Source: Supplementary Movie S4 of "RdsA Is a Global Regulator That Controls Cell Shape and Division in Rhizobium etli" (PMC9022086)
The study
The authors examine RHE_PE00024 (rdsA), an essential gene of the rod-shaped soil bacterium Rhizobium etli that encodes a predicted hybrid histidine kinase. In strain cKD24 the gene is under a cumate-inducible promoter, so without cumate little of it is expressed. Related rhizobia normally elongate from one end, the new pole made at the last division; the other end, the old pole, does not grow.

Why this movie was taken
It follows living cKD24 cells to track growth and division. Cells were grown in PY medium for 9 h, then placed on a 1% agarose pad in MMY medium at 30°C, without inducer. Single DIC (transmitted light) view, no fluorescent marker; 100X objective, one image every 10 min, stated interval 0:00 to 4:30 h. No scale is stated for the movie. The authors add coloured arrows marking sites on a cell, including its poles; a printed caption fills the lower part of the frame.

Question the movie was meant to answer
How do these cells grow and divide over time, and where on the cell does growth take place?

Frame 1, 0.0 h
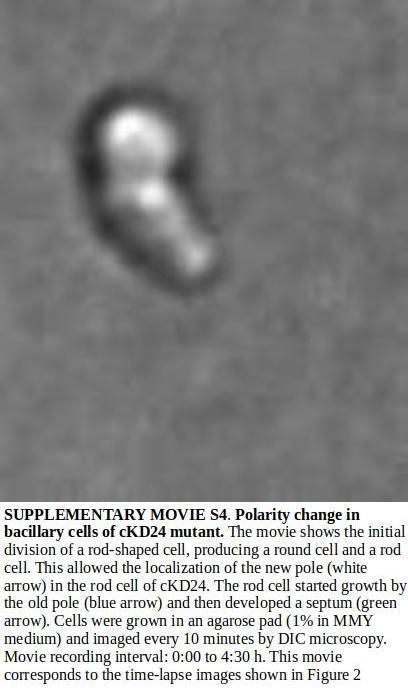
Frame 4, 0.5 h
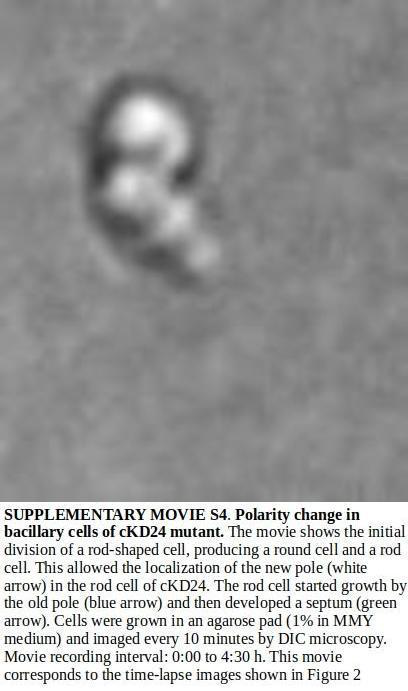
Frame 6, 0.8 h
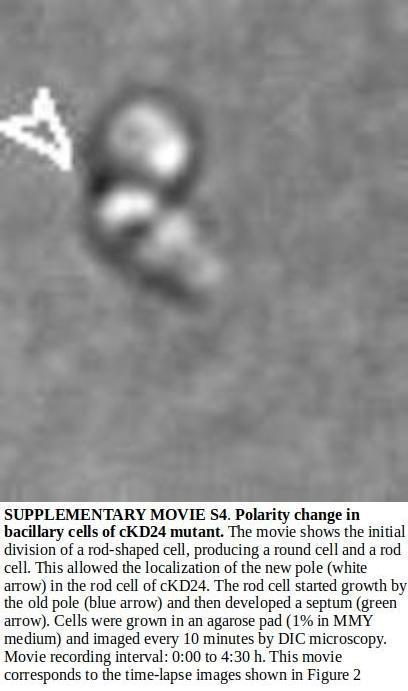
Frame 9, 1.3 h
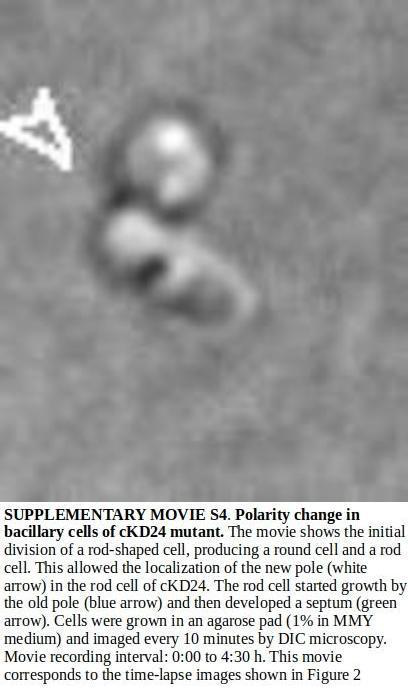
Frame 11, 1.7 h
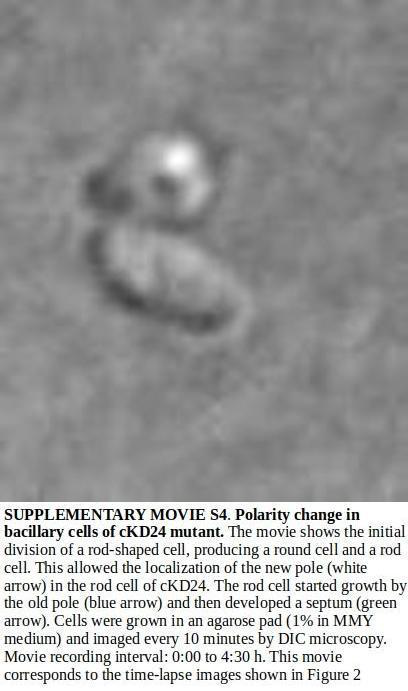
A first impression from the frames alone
Old-pole growth may be a growth pole that was never switched off, rather than a reversal of polarity. Seen: at 0.0 h the cell already has a broad half and a narrow tapering half. The tip of the narrow half becomes the rod's old pole and later extends as another narrow cylinder (2.7-3.3 h). Inference: in the second cycle the narrow part is the newly grown part. If the same held in the first cycle, this tip was already the growth pole before division. Growth would then have resumed at the same tip, a failure to pass growth-pole identity to the septum and new pole. That implies a different molecular defect from choosing the wrong pole. The movie starts too late to show the earlier history.

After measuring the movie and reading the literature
Did the old end restart, or never stop?
In one filmed mutant cell the old end seems to lengthen, but whether it was already growing before the last division cannot be told, because that period was not filmed and no movie shows a tip growing both before and after a division.

The test this idea needs cannot be run: the rod's preceding growth cycle was not filmed, and none of the three other movies follows one tip through growth, division and growth again.

Rhizobia normally grow at one end. Before division, growth leaves the tip for the division site, and each sister then grows from the end made there. The sister that keeps the old growing tip must silence it. The first reader proposed that this silencing failed here.

In this one cell (1 of 1) the narrow, tapering tip can be followed to become the rod's old pole. Up to 3.5 h the added length looks like a narrower cylinder on that side (by eye). Later lengthening is different: from 3.8 to 4.5 h the outer compartment stays about 151-162 pixels long, while the septum moves 31 pixels from the axis start. Old-pole growth is therefore plausible up to septation, not afterwards.

For the earlier cycle, evidence is weak and mixed. From 0 to 80 min the neck-to-tip distance shows no net gain (150 to 149 pixels, dipping to 129), against 57-60 pixels per hour later overall. A pause followed by renewed growth at the same tip fits; so does an inert tip that was switched on. 'Never switched off' is not shown. The single wild-type cell has a narrower newly grown half, but hardly any taper at the start, so shape is a poor guide to history.

Two other tips in the movie have a filmed past, and neither (0 of 2) is seen to go on growing: the outer daughter stays the same length for 40 min, too short to decide, and the sibling's first bud appears to lengthen at its base. Both are against a general hand-over defect, though neither excludes one in some cells.

The paper reports this cell as a transient polarity change and counts old-pole growth at 12.3% and 29.0% of rods by mother shape, against 1.4% in wild type. The reconstructed counts, about 9 of 73 and 9 of 31, differ only marginally (P = 0.050). It does not, in the passages read, ask what the pole did before. Its caption and Fig. 2 legend disagree on the mother's shape.

The behaviour has precedent: in S. meliloti amiC mutants the growth marker, after visiting mid-cell, returns to the former growing pole in 26% of cells and goes to the former non-growing pole in 9%. If it holds here, it is a new case of a known kind. The mechanism and RdsA's part are untested. Re-sorting the authors' lineages by which pole grew one generation earlier would decide between hand-over failure and reversal.

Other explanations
1. True reversal, about 30%: an inert tip was activated after division. For: the flat first 80 min; the 9% class in S. meliloti; the movie caption calls the mother a rod, leaving open which half was new. Against: rod half is the narrower one.
2. Random choice of growth site after general loss of polarity, about 20%: the tip's history is irrelevant. For: several growth sites on round cells (Video_3), many downregulated division genes. Against: the round sibling makes two rods from about one place beside its new pole, 1 cell.
3. Growth near the septum or in the broad part, or widening and tilt, mistaken for tip growth, about 10%. For: after f24 lengthening is on the new-pole side of the septum, and no fixed wall mark exists before it. Against: narrower added cylinder up to f22 (by eye).
The taper at frame 1 may also be optical, since contrast inverts around f8-f11; this weakens the leading explanation without favouring one rival.

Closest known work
Nearest opened: PMC7822825 (passages), S. meliloti amiC, amcA and RgsS-SPOR mutants. Same: growth zone at the old pole after division in about a third of cells, including 26% at the former growing pole of the daughter. The marker had first moved to mid-cell, so there too the pole is used again rather than never left. Differs: other genes, fluorescent markers and HADA, previous cycle filmed. What is left as new here is only the possibility that RdsA depletion does the same in R. etli.
PMC5686542 (passages), A. tumefaciens popZ: cites PodJ as proposed regulator of the growth-pole to old-pole transition; says popZ loss does not affect it.
PMC5553026 (passages): PopZ moves from old to new pole at division and cites PodJ as required.
PMC4907119 (PodJ loss) and PMC4577194: not available, known only through citations; the former may be closer still.

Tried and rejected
Global segmentation failed on most frames; perpendicular widths were noise-dominated; whole-frame registration was dominated by cell and arrows, so lengths were measured within the cell. Whole-cell length in f1-f9 varies without a trend, 216-244 px.
My first reading that the new-pole part keeps its length to f28 was wrong and is withdrawn: the septum moves 31 px away from the axis start in f24-f28.
Internal comparison, first rod budded by the round sibling: from tip halo to base halo about 120 px (f20), 125 (f24), 159 (f28), while tip-to-second-dark-patch spacing stays 63-75 px (f19-f28), with an extra dark patch at the base by f28. This suggests growth at its new-pole end. Dark patches are not fixed marks, f27 base is ambiguous, and whether the bud had first grown at its tip is itself assumed.

